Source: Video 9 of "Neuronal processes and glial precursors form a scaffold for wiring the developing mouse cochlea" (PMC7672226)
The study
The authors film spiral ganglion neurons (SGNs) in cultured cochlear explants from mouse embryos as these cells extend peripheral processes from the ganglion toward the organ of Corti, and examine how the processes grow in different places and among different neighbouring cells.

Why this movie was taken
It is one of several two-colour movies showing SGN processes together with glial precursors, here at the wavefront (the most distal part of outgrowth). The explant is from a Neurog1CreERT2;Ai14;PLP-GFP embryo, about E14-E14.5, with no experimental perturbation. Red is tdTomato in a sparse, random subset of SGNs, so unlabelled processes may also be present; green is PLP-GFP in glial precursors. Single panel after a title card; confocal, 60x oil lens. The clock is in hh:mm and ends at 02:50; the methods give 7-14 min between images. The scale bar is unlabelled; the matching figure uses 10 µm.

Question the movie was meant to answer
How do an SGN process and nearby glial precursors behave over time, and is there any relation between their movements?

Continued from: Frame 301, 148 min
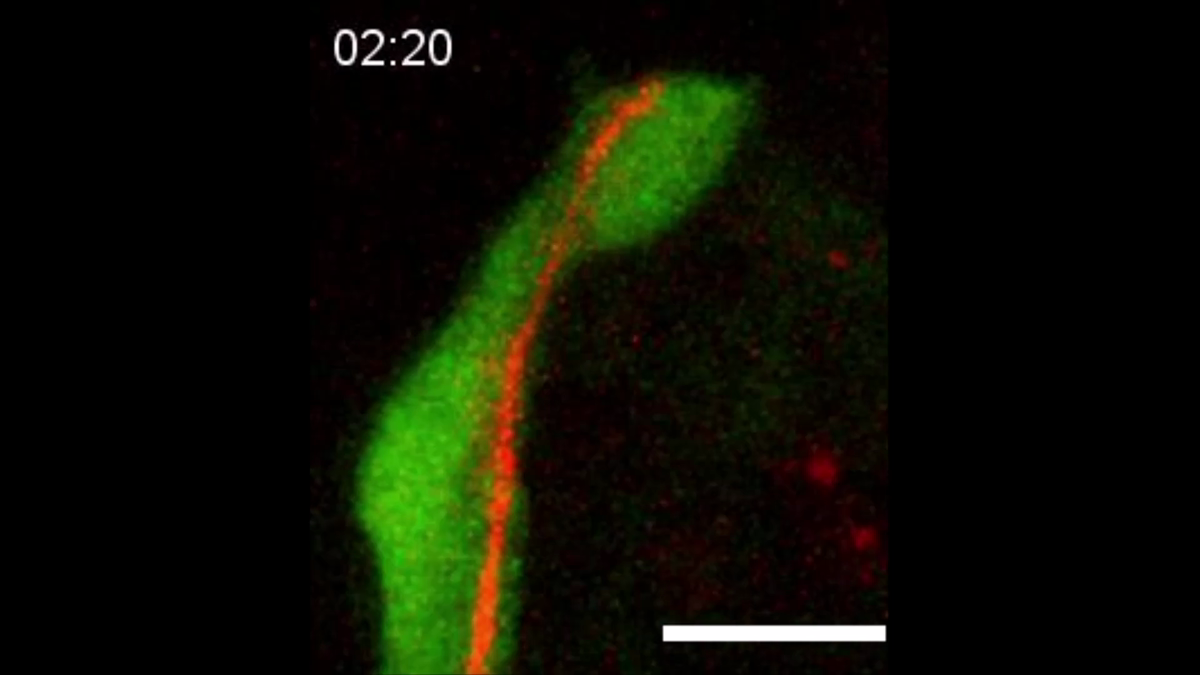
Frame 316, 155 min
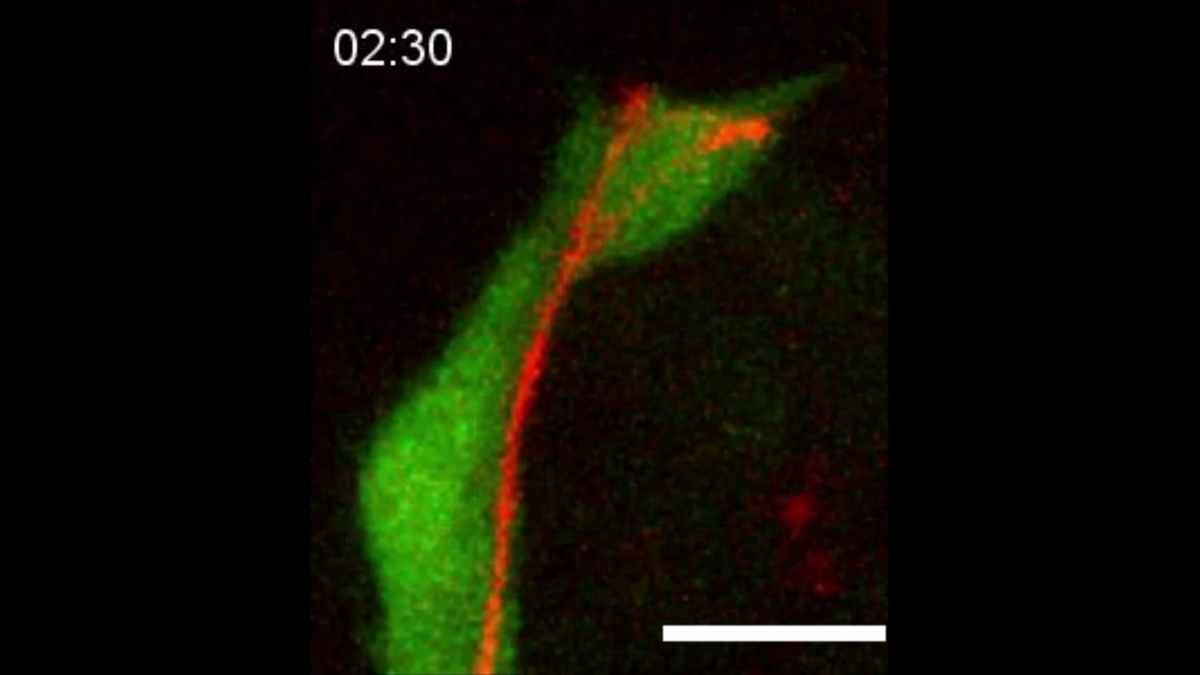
The SGN process gains a second tip on the far side of the broad glial head, aimed at a freshly extended glial spike. The bright new tip is joined to the neurite by two faint links of similar strength: one runs along the glial front from the old tip, about 5 µm away (if the bar is 10 µm), and one crosses the head from the shaft near the glial neck, about 10 µm away. The growth cone may have split and swept part of itself across, leaving a trailing strand, or a new branch may have sprouted near the neck. The second route would be fast for 10 minutes, so thin exploratory protrusion with cytoplasm gathering at its tip is likelier than a consolidated shaft. A second labelled neurite is not excluded. The single shaft seen earlier was only a brief state.

The old tip barely moves but dims and splays, and now pokes slightly past the glia because the margin beside it has drawn back about 1 µm. It can therefore hold briefly with little visible glia ahead.

The PLP-GFP spike reaches about 4 µm past the new tip. Glia lead again, but both arose within one interval, so their order is unresolved.

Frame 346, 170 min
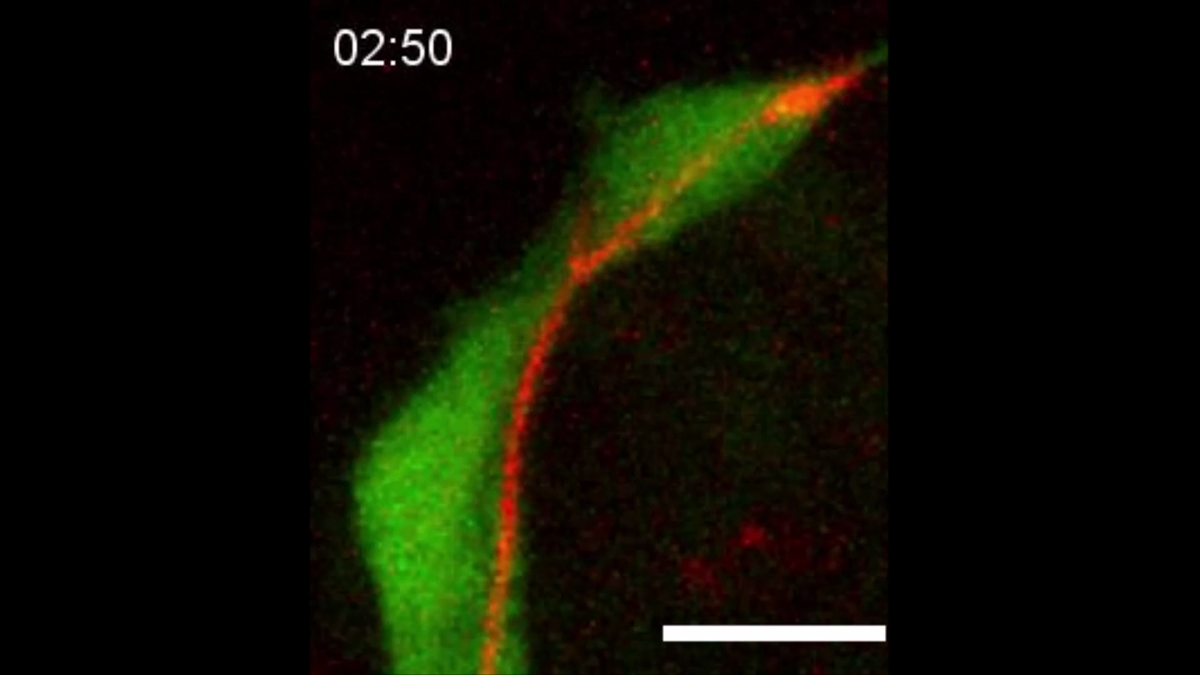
The SGN process resolves its fork by committing to the branch aimed at the glial spike and withdrawing the other. Its furthest reach grows by about 4-5 µm (if the bar is 10 µm), all of it by 02:40, when a faint tdTomato thread runs along the spike ahead of a bright knob. By 02:50 the reach is unchanged, and the patchy link behind has become a continuous, straighter shaft, probably under tension and being consolidated by microtubules. The old branch dims and breaks up, then shrinks to a stub of about 2-3 µm, so its hold past the glia was temporary. This trade-off favours two branches of one neurite competing for material.

The leading glial precursor narrows its fan-shaped head, draws it out along the same axis and carries its bright body about 2 µm forward. The neck behind it loses about half its PLP-GFP, as if the leading glia were pulling away from the brighter body behind. The spike preceded this advance, but it leaves the field, so its remaining lead is unknown.

Across the movie, the neurite's lasting advances follow glial extensions, though not every extension is followed. That supports glia as a permissive path, but without removing them a shared cue or unlabelled neurites remain possible.

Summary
In this system an SGN process extends a motile growth cone toward the organ of Corti while glial precursors protrude and migrate along the same path. At 00:00 the labelled process lay between two PLP-GFP bands, its tip 2-3 µm past the thick glial front but with a dim glial shelf beside it. From 00:10 to 00:40 the glia forked and extended one arm ahead, while the neurite shifted its growth cone between routes without net gain. At 00:50 a thin neurite probe passed the arm's end. The arm collapsed by 01:00 and the probe was lost by 01:10. The glia re-extended by 01:40, with the neurite about 6 µm behind. The neurite then entered this arm (01:50-02:00). Next the bulk of one glial band, probably a cell body, moved about 9 µm through the neck into the arm (by 02:10) as the neurite shaft filled in. At 02:30 the neurite forked, and by 02:50 the branch along a new glial spike had advanced and thickened while the other shrank to a stub. Growth thus came as repeated probing, with few probes kept, probably through actin-based protrusion followed by microtubule consolidation.

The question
Partly answered. Process and glia stay closely apposed, and their movements are related but not locked together. Glial protrusions extended first by 00:40 and 01:40, and the neurite followed at 00:50 and 01:50-02:00. The bulky glial part moved only after the neurite had entered the arm, so it is the protrusion, not the thick glial body, that leads. The spike was present before the final advance (complete by 02:40), although its order relative to the new branch at 02:30 is unresolved. The neurite lost its distal reach after a glial arm collapsed (01:00-01:10). Against a strict rule, the tip began ahead of the thick glial front and held past glia at 01:00 and 02:30. The movie supports glia as a permissive path, but one process, unlabelled neurites and no perturbation leave causation open. In other work, mouse ears lacking Schwann cells still have afferents that reach the organ of Corti, but many overshoot it (PMC3981815), which fits a role in targeting more than an absolute need.

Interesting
1. The neurite redirects by swapping branches: at 02:50 the distal shaft follows the newer branch, with a stub where the other stood. Branches may compete for microtubules or membrane. Fairly sure of the swap, less of the mechanism. Test: image EB3 comets and actin during forks.

2. The brighter glial band stays nearly in place, while the bright part of the other moves into the head between 01:50 and 02:10. This resembles the two-step migration of neurons, where a leading process extends and the cell body then translocates (PMC7490296). Sure that the PLP-GFP mass moved, fairly sure there are two cells. Test: nuclear and sparse membrane labels in glia, filmed for longer.

3. At 01:00 the distal neurite stays bright and in place 3-4 µm beyond the collapsing glial arm, then is lost by 01:10. It may be anchored briefly to matrix or unlabelled processes, with glia needed for lasting support; chance retraction is also possible. Moderately unsure. Test: ablate a glial arm by laser and time the neurite's response, with all neurites labelled.

